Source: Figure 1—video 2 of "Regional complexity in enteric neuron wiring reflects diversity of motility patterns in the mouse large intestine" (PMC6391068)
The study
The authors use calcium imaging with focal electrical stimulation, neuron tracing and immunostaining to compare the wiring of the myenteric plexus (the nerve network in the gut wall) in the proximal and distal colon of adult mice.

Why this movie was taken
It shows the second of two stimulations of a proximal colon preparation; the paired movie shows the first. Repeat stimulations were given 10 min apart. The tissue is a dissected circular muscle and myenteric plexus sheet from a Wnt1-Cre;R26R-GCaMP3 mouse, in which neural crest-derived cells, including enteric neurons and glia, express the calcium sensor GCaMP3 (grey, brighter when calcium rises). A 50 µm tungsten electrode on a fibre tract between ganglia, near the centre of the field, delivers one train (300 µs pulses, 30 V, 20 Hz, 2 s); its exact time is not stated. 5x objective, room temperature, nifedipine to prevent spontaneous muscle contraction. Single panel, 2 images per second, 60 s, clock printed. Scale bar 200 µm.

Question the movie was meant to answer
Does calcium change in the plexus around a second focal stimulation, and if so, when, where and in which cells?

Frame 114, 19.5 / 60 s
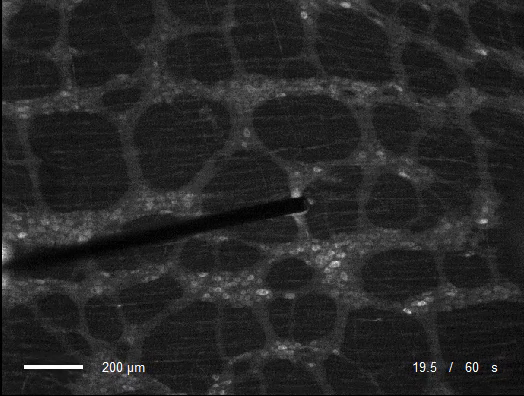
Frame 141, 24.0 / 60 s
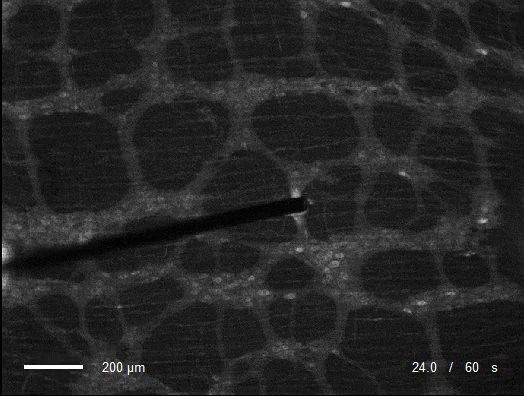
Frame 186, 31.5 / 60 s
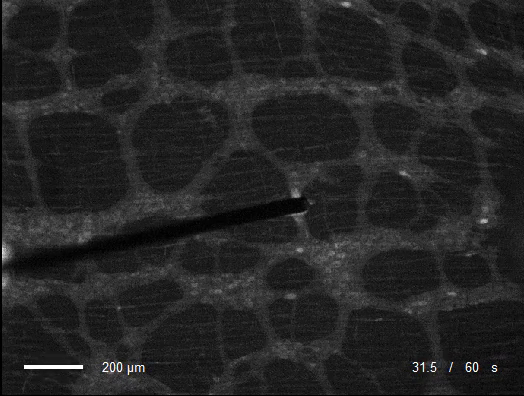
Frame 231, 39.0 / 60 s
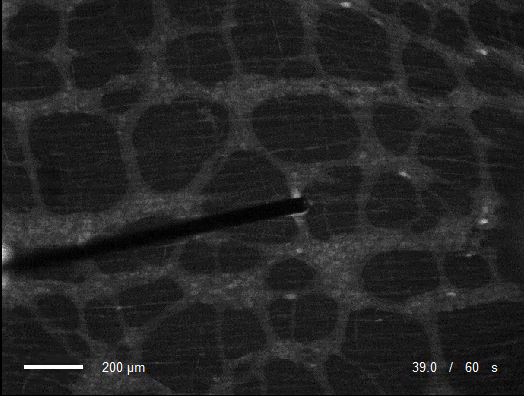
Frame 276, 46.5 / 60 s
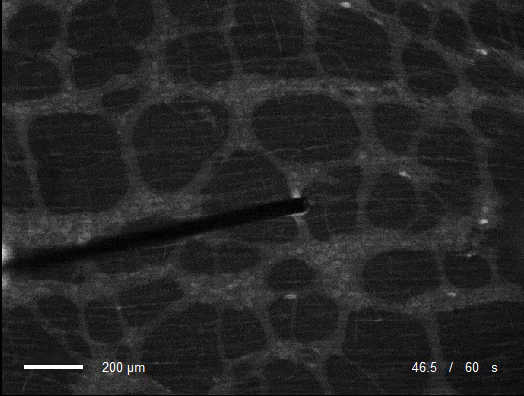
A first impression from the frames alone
A single cell starts its calcium rise seconds after the train and outlasts nearly every neuron. Seen: the cell is not among the ringed responders during the train. It gains GCaMP3 signal from about 18 s while its neighbours fade, stands out alone from about 24 to 31 s, and merges back by about 46 s. Its neighbours dim while it brightens, so bleaching, stray light or a whole-tissue focus change cannot explain it. My notes record nearly the same course after the first train, so it is probably evoked. Known: enteric glia can respond to neuronal ATP more slowly than neurons do. Inference: this may be a glial cell at the tract entrance sensing release from the most heavily driven axons. A neuron with delayed store release, or a cell responding to mild axon injury, also fits. It is odd that only one cell does this among many presumed glia.

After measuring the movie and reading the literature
One gut cell lights up late, twice
In one mouse colon preparation, one small cell near the electrode brightened seconds after nerve stimulation, when most neurons were fading, and did so again ten minutes later; it may be a supporting (glial) cell, whose delayed responses are already known, but its identity was not tested.

Identity and cause could not be tested: the files hold no glial or neuronal marker, drug or sham stimulation. What can be shown is a time course.

A brief train to one fibre tract lights the proximal colon plexus within half a second, and most responders have peaked and faded within a few seconds (median peak 13.0 s for a train at 10 s). One small cell, where the tract enters the ganglion below the electrode, differs. During the train its place is darker than the glowing tissue around it. From about 16 s it brightens while its surroundings dim, peaks broadly at 26.5 s and is still above rest at 45 s. Movement is 1-2 pixels, and a fit that allows for it gives the same course.

In 2 of 2 trains, ten minutes apart, this cell has the same half-rise (19.0 s), peak time and nearly the same size (98 and 101 units). The observation is confirmed; that it is evoked is a strong inference from two trains in one preparation. The claim that only one cell does this fails: a strict search finds a second, about 970 um from the tip. That cell repeats less exactly, peaking at 24.0 and 30.5 s. In the distal colon, 2 of 6 selected late sites repeat in time, three do not repeat, and several are brief.

The cell looks filled and covers 21-23 pixels, against 34-56 for four responders segmented. The same laboratory showed delayed glial transients in mouse colon after the same tract stimulus, and sparse glial responders about 20 s late in submucosal ganglia, though only under a VPAC2 blocker. A glial cell is therefore the favoured reading, at about 55%. Against it, some ringed neurons have slow second phases, the distal late events look partly neuronal, and low magnification cannot exclude a small neuron. Electrode injury is less likely, because the cell recovers and repeats, but tract beside the tip does stay bright to the end. A small early response under the glow is not excluded.

The text passages and Figures 1, 3 and 4 of the source paper do not report late cells; Figure 5 and its supplement, on neuron position and size, were not opened. The finding is real but is a new instance of a known kind. Repeatable recruitment of one particular late cell is what remains new, and it rests on one cell.

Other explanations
1. Late or slow neuron (slow synaptic input, second wave of network firing, store release), about 35%. For: D and E; brief distal events rising together at about 21-23 s. Against: A shows no ring and no separable first response.
2. Fast response hidden by the glow, followed by a separate late rise: not excluded. With shifts allowed the template shows 17-28 units at 11-14 s; at fixed position it is negative. The late climb in raw signal from 15.5 s is separate in either case.
3. Electrode injury or electroporation, about 10% as a contribution (can overlap with glia or neuron). For: tract stumps beside the tip stay bright to 60 s, mainly after the first train (cell G); A is only about 150 um from the tip and its recovery is slower after the first train. Against: A recovers nearly to rest and repeats; C is remote, though it lies beside the bright spot by the electrode shaft.
4. Drift or focus, under 3% for A. Movement is 1-2 px and the excess survives shift-tolerant fitting.
5. Spontaneous event, about 10%. Against: same timing twice for A. For: three of six distal late sites did not repeat and C's peak differs by 6.5 s.

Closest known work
Nearest: PMC3801083 (opened), same laboratory, mouse colon myenteric plexus. A 2 s, 20 Hz train on an interganglionic connective gives immediate fibre responses and delayed secondary transients in enteric glia (Fluo4); Wnt1-Cre;R26R-GCaMP3 with Sox10 staining is also used. Same: tissue, stimulus, delayed onset. Left as new: the same single cell seen late in two trains 10 min apart, in one preparation, unidentified.
PMC5403822 (opened): same electrode and train; delayed glial responses, latency 20.5 +/- 2.9 s, 1.3 glia per ganglion, in 7 of 13 jejunal submucosal preparations, only under a VPAC2 antagonist and not in time controls. Sparseness is similar; the need for a drug counts against simple equivalence.
PMC4639702 (opened): colonic glia follow neurons by 2-3 s and stay active longer during motor complexes.
PMC6504831 (opened): delayed glial transients after NMDA in mouse distal colon.
PMC9232139 and PMC5816811 (not opened): leads for the slow-neuron rival.

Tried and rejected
A median-filter search returned no output. A registered peak-time search gave many edge artefacts near 21 s, because the local registration is wrong far from the ganglion; replaced by unregistered searches requiring a raw rise, local rise and later fall. The distal part of a check failed with an error and was rerun. Candidates B (about 10 units) and F (a resting bright body) were dropped as weak or movement-driven. A tract-entrance rule is not supported, since C is not there. A 'general late-glia class' is not claimed, since distal late events differ in duration and often do not repeat.

